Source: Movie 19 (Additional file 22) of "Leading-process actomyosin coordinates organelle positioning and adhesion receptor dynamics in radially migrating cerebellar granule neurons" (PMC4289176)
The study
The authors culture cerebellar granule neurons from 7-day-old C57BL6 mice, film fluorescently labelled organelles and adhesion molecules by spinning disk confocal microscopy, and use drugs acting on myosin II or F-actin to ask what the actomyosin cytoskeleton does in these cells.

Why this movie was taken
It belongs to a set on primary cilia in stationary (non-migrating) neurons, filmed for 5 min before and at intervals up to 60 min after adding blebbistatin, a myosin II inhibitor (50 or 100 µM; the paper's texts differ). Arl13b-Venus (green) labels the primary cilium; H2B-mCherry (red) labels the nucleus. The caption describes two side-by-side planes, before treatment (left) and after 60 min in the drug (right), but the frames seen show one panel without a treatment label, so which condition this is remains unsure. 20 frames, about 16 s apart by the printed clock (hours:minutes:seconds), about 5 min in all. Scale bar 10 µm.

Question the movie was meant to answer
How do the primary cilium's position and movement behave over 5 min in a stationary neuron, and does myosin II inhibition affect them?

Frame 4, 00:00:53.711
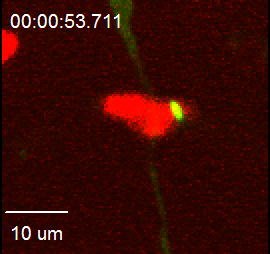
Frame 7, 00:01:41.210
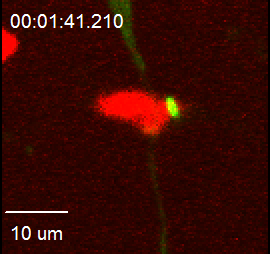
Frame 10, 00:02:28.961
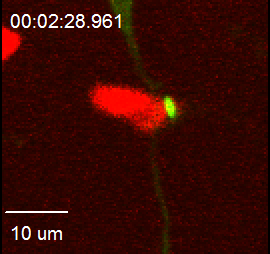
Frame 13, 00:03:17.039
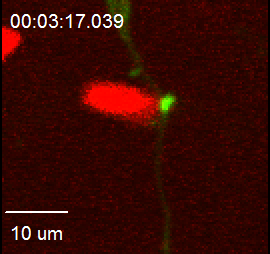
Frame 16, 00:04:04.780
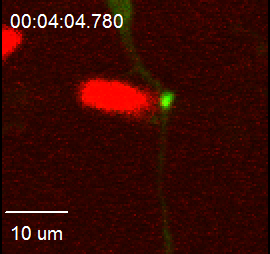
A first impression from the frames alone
The large cilium swing coincides with release of the cilium from overlap with the nucleus. Seen: through frame 10 the cilium overlaps H2B-mCherry signal, has a faint chromatin tip beyond it, and only wobbles. Between frames 10 and 13 the tip withdraws, the lower nuclear lobe fades, the mCherry overlap on the cilium drops, and the cilium swings about 50°, during the fastest nuclear slide. Inference: the nucleus may have wedged or flattened the cilium against the cell surface, so its lean is set partly by nuclear position, and the swing is passive release rather than motor-driven turning. A drug could then alter cilium motion indirectly, by altering nuclear motion.

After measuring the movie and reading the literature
Cilium turns as the nucleus pulls away
In one cultured mouse neuron the cell's small antenna turned by about 47 degrees just as the nucleus slid out from beside it, but it made another large turn later with the nucleus already gone, so release by the nucleus is not shown to be the cause.

Limits first: this is one release event in one cell; contact, tether and 3D tilt could not be tested, because no stacks, base marker or comparable second cell are available.

The cilium begins overlying the right end of a deformed nucleus, with faint H2B signal beyond it. Over five minutes the nucleus loses its lower lobe, becomes a smooth ellipse and its centroid moves 5.7 um left, against 2.5 um for the cilium. Between frames 10 and 13 the cilium turns from 107 to 60 degrees while the nuclear edge goes from just past its centre to 1.1 um away, and red under it drops from 103 to 47 levels. The coincidence is real: five thresholds agree on the angle, bleed-through is small, and total green is flat to frame 12. 'Fastest slide' holds for the centroid (1.14 and 0.82 um steps) but not for the left edge, so lobe loss accounts for part of it.

Release by the nucleus is not supported. Of three excursions of 29 degrees or more, one is at release. One came earlier, under overlap (frames 2-6, 29 degrees); one came later (17-19, 39 degrees), with the edge at least 1.28 um from the cilium centre and nuclear steps of 0.13-0.31 um. The late cilium looks short (2.3 against 3.45 um), so a small tilt may appear as a large turn; it is the weakest part of this argument. Step correlations are weak (Spearman 0.17 for size; 0.34, p = 0.15, with overlap) but 19 steps give little power. In the other direction, angle and overlap do fall together through frame 17, which keeps a local influence of the nucleus possible.

The best inference is that this cilium changes lean repeatedly and that rearrangement of the soma, or chance, explains the coincidence (0.68 together). The vertical process meets the cilium at frames 11-14 by eye, but its measured shift is at 12-14, after the turn began, so it is a companion, not a shown cause.

The movie is probably pre-drug: it resembles Figure 7B 'Pre', and 0.020 um/s fits pre-drug values. The figure crop differs.

None of five other movies holds a scorable release. The paper plots speed and position only. Active base motion and centrosome-nucleus coupling are known. What remains is a caution, for this cell: the nucleus of a 'stationary' neuron moved more than its cilium.

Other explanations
1. Passive release from nuclear wedging (first reader). FOR: tight timing at frames 10-13 (1 of 1 release events); overlap beyond bleed-through; angle and overlap decline together to frame 17. AGAINST: 39 deg swing after separation, 29 deg excursion before it, and the lean returns to 106-108 deg with no overlap; stacks were 10 um thick, so, if the movie is a projection, overlap need not be contact. About 0.17.
2. Nucleus drags the ciliary base (tether) instead of wedging the shaft. FOR: from frame 10 to 13 the lower end moves 11.5 px left, toward the nucleus, and the upper end about 4 px right. AGAINST: which end is the base is unknown; at 17-19 the upper end moves left about 9 px with little nuclear movement. About 0.10.
3. Artefact (drift, focus, bleed-through, bleaching). FOR: saturated channels, late dimming. AGAINST: drift does not rotate a rod; green sum flat to frame 12; angle independent of threshold; background steady. About 0.05.

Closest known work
PMC8552149 (review, passages opened), nearest: active motion of the basal body contributes significantly to primary cilium tip fluctuations, with rotation at the base. Same: cilia lean changes without motile axoneme. Differs: optical-trap work and models, no neuron, no nucleus. 
PMC4289176 (source, passages opened): same cells and cilium displacement; no angle. 
PMC4522564 (passages opened): in interneurons on N-cadherin the centrosome moves synchronously with the nucleus; no cilium angle. 
PMC11320830 (passages opened): P7 granule cells have pocket and concealed cilia; static EM. 
PMC9658458 (review, passages opened): cilium orientation and migration; no nuclear wedging. 
PMC10791920 (not opened, search opening only): nuclear LINC signal and prophase centrosome position. 
PMC4321243 (lead from memory): could not be opened, untested. 
Left as new: only one cell's timing of cilium turn and nuclear withdrawal; nothing on that was found in 9 searches of open titles and abstracts.

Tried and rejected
Threshold dependence of angle: rejected. Bleed-through as main source of overlap: rejected (ceiling 20-25 of 124 levels). Defocus as cause of the turn: rejected to frame 12; from frame 13 tilt, defocus or bleaching may contribute. Nuclear tracks in a check (clipped window) and nuclear speeds in a check (wrong columns) were invalid and replaced by a check. Movie 20 angles rejected (round spot). Process arrival as trigger of the turn: not supported, measured shift comes later.

